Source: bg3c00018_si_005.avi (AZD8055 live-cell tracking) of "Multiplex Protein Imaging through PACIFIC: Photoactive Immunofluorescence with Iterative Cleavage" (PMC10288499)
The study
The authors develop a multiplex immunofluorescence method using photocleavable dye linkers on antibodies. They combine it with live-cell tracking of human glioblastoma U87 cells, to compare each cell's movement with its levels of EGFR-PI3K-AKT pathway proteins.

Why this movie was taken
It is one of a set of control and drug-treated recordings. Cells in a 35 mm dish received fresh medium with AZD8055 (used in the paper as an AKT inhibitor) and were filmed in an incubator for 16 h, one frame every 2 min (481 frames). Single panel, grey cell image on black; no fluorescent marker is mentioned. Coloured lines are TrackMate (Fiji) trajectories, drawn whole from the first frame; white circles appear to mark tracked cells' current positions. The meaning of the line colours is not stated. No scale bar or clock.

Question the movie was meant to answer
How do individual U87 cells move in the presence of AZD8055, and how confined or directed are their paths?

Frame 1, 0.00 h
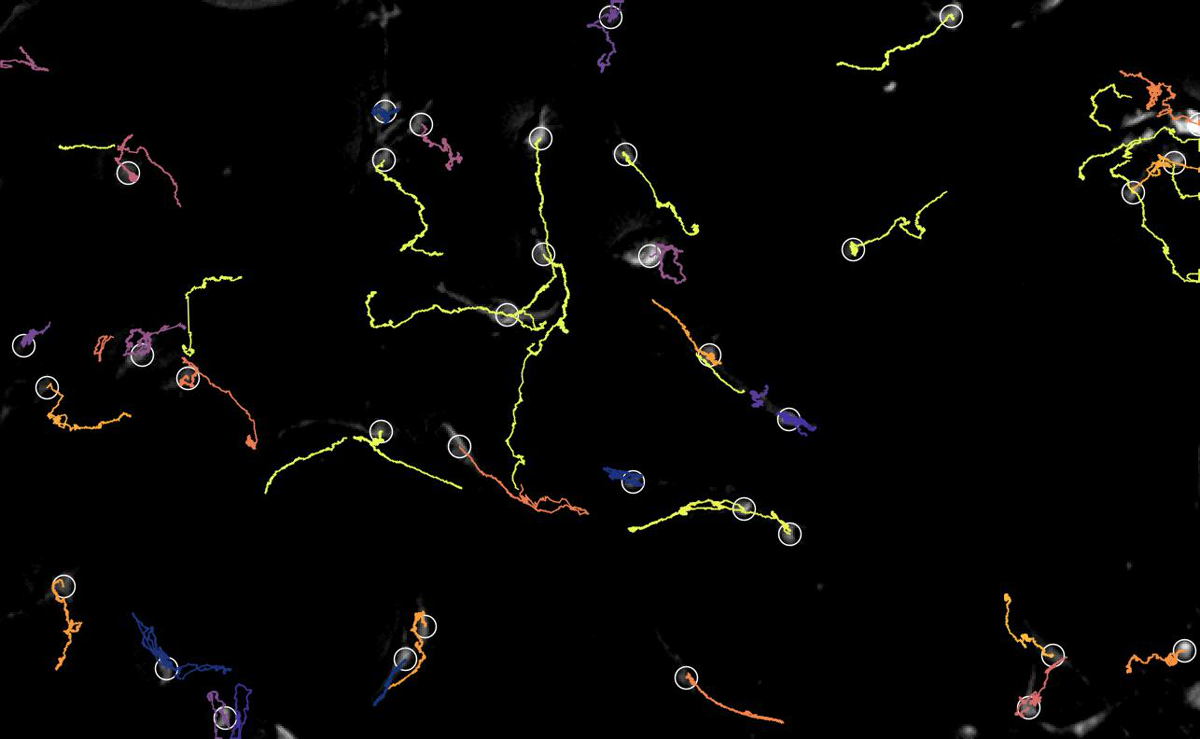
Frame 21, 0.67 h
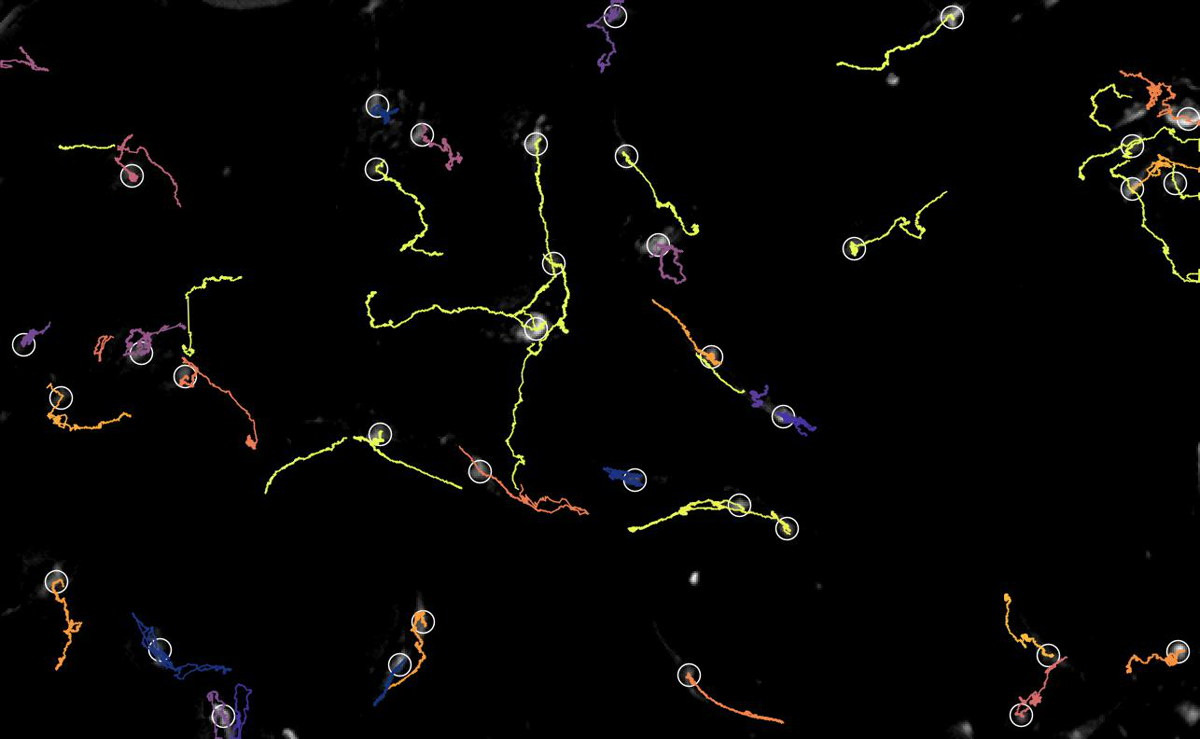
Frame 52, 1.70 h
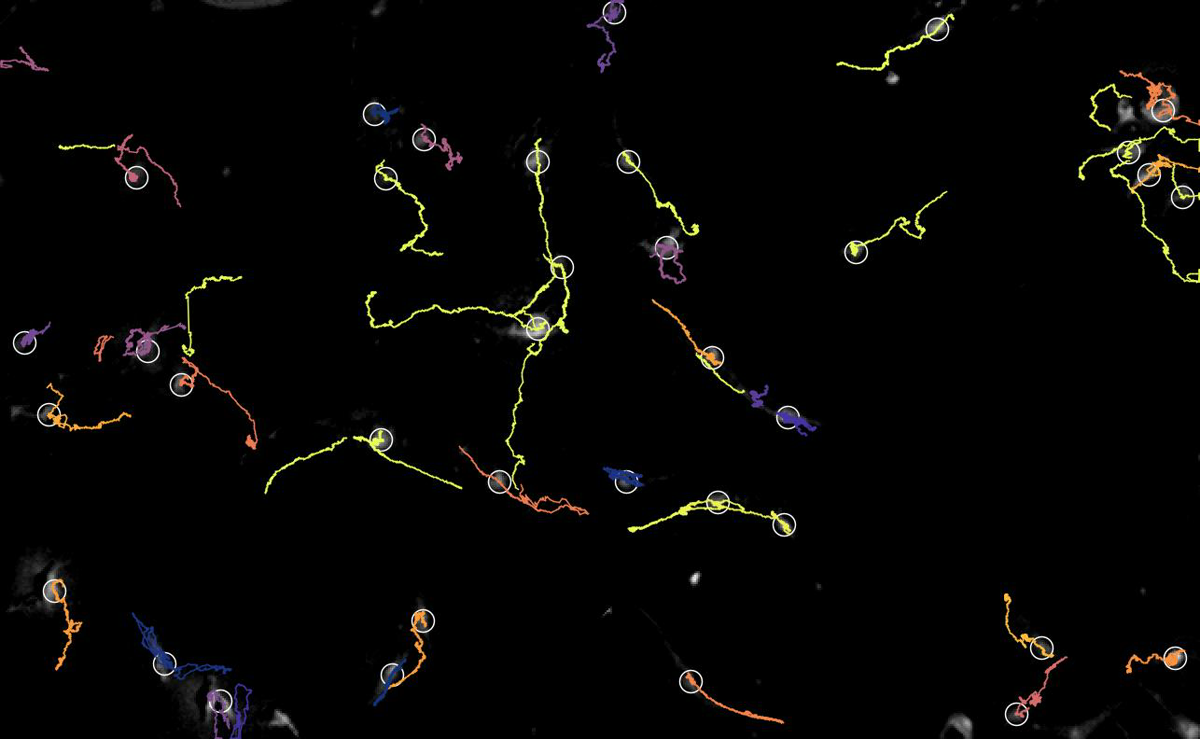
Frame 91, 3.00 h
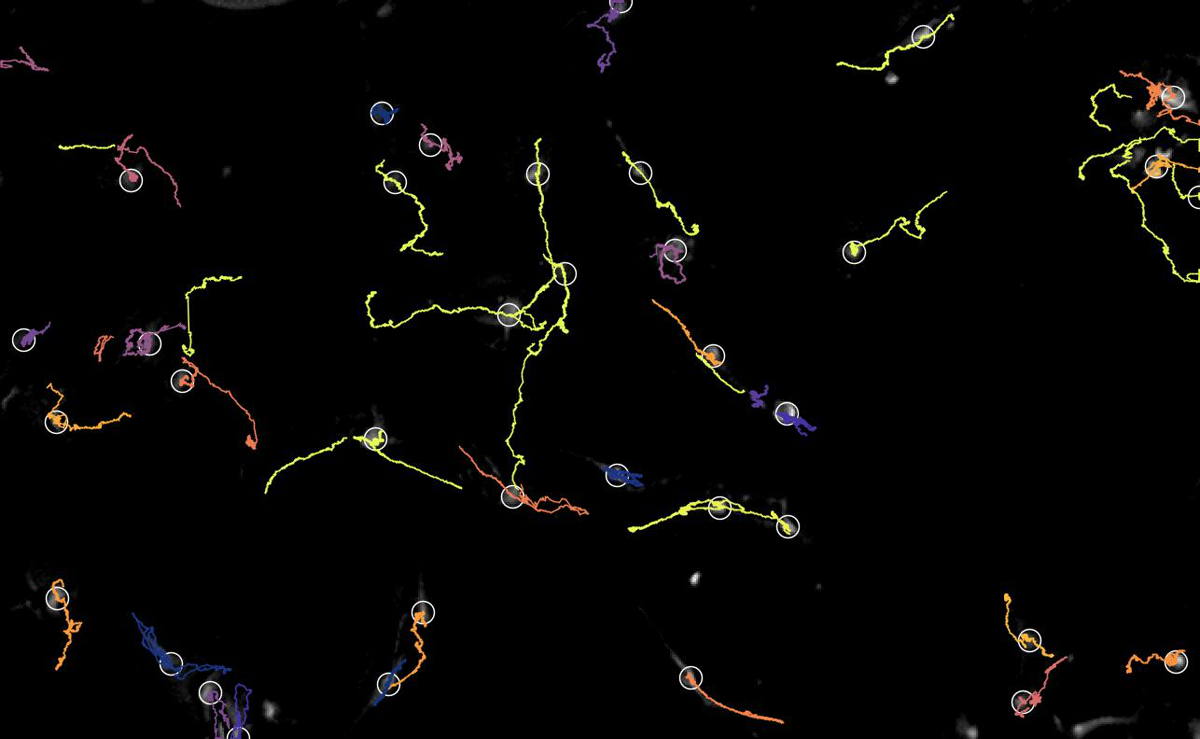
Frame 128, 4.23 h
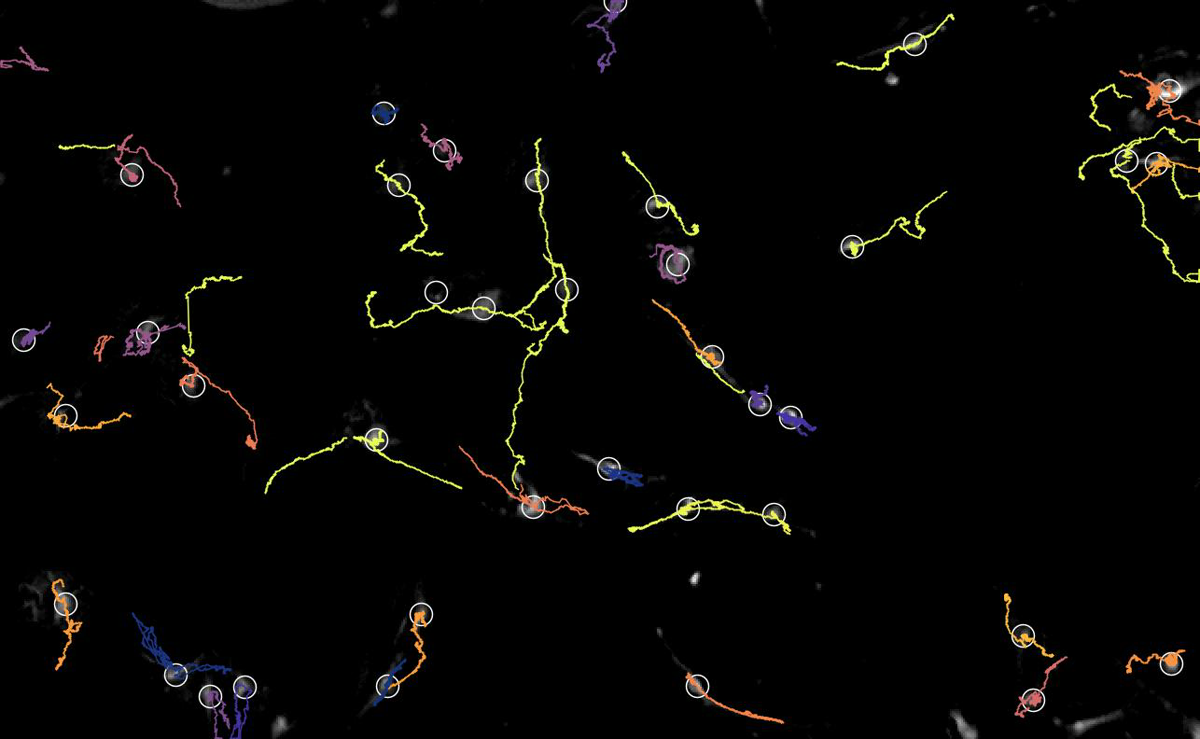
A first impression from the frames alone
A pair separates for about 7 h, then closes again until only one body is tracked. Seen: by eye, the two bodies drift apart from about 1.5 to 4 circle diameters by 7.3 h, then approach steadily to about one diameter by 12.8 h. From 12.9 h one tracked position remains and moves back along the same axis. Faint bright strands run along that axis. The notes do not describe this pair. Slow, smooth divergence and return on one line is unlike two independent walkers. Inference: a persistent bridge between sisters, adhesion through long processes, two lobes of one stretched cell, or a failed late separation giving a binucleate cell. One cell sliding over the other with loss of a detection is the plainest reading.

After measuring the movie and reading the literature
Two glioma cells part, return, pass, and separate
In one pair of brain-tumour cells, the two bodies drift apart for about seven hours, come back together and slide around each other; the "lost" one is still visible, and only its tracking mark is dropped.

What cannot be tested comes first: there is no nuclear or membrane label and no force measurement, and only one pair shows the whole sequence. So cell number, sister relation and pulling stay untested.

The first reader noticed two tracked bodies near the lower edge that part for about seven hours, return, and then leave one tracked position. The circle motion is real. Separation rises from 1.75 circle diameters to 4.33 at 7.2 h, then falls to about 1.3 by 12.5 h, with both circles found in every frame up to 386. One circle is gone from frame 387.

No body is lost. A bright second body sits where the lost circle was. Followed forwards and, independently, backwards, the traces agree in 95 of 95 frames; with the loosest step limit they agree in 73 of 95, differing where a drawn line covers the body. It comes within 0.78 diameter of its partner at 14.2 h, turns around it by 126 degrees without a jump, and ends 2.6 diameters away at the opposite end of their axis. The two have changed places. This largely meets the reader's refutation test and confirms the reader's plainest reading: sliding past, with a lost detection. Fusion is contradicted; two lobes of one stretched cell is very unlikely.

A connection was partly right. From about 6.5 to 9.3 h a continuous process joins the bodies, where earlier the gap mostly falls to background. It appears about an hour before closing starts. Against pulling, the measured link weakens at 9.7-10.9 h while closing continues, though the measure is less reliable then.

The behaviour cannot be tied to the drug. One Control 1 pair overlaps and separates again under one circle, and one AZD8055 + LY2584702 pair shares a circle until it moves apart: dropped or shared detections in 2 of 4 movies opened. The full cycle appeared in 0 of 4, but my circle detector worked poorly in three of them.

The paper uses the tracks only for the confinement ratio. The pair is visible in Figure 5b, undiscussed. A track cut at a meeting could alter that cell's ratio (inference; frequency not measured).

The nearest opened paper, PMC10931022, already describes U87 cells parting, stretching a connection and moving back while it shortens. Walking past is a named collision outcome (PMC3773336), with rotation-like pair motion in a model (PMC5161303). I found no new biology: an ordinary meeting, made to look like a merger by a dropped mark.

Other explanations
1. Fusion, or failed late separation giving a binucleate cell: contradicted by two re-separating bodies, 1 of 1; under 2%.
2. Two lobes of one stretched cell: the path between bodies falls to background in most early samples, and they rotate and exchange ends; about 3%. A thin fibre below the display's black level cannot be excluded.
3. Sisters joined since an earlier division: the pair is already present at frame 1 and no division is seen; the link appears late. About 10% as to origin; compatible with the main explanation.
4. Active pulling after process contact: the link appears at about 6.5 h and closing starts at about 7.5 h. Against: the measured link drops to 0.5-2.1 at 9.7-10.9 h while the pair continues to close (measure less reliable there). One pair, no force; 15%; compatible with the main explanation.
5. Bounce with swapped identities, no passing: contradicted by continuous rotation without a bearing jump above 10 degrees; about 3%.

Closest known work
PMC10931022 (passages opened), nearest: live U87 MG and LN229 cells; thin connections form as touching cells move apart, stretch, and shorten again as cells move back together. Same cell line and same part-and-return behaviour; differs in membrane labelling and no AZD8055; passing not described in the passages read.
PMC3773336 (passages opened): neural crest cells on lines; reversal, adhesion or walk-past. Same outcome class; other cell type, imposed line.
PMC5161303 (passages opened): model listing reversal, sticking, walk-past (1.6% of neural crest collisions) and chaining; walk-past involves a rotation-like pair motion.
PMC4845473 (abstract only): tracking fails on overlapping nuclei; related to the lost detection.
Left as new: only that both steps were seen in one pair of AZD8055-treated U87 cells.

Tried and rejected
The first automated census chose a wrong circle radius for Control 1, so its zero there is not used. A second run returned nothing; a third failed for lack of cv2. The repeat detected circles well only in the main movie and si_003; in the main movie it listed the target's end (frame 385) but missed its open-close cycle, as it began that track at frame 73. Another pair in the main movie opens and partly closes (2.3 to 4.3 to 1.6 diameters), but both cells end up moving the same way on one curved track and do not exchange ends. The si_002 hit was one cell coming past a stationary circled object. The bridge measure is unreliable before 2.9 h and after 9.3 h, when the control path also picks up signal. The first second-body trace had a 9 px jump and is superseded by a check.

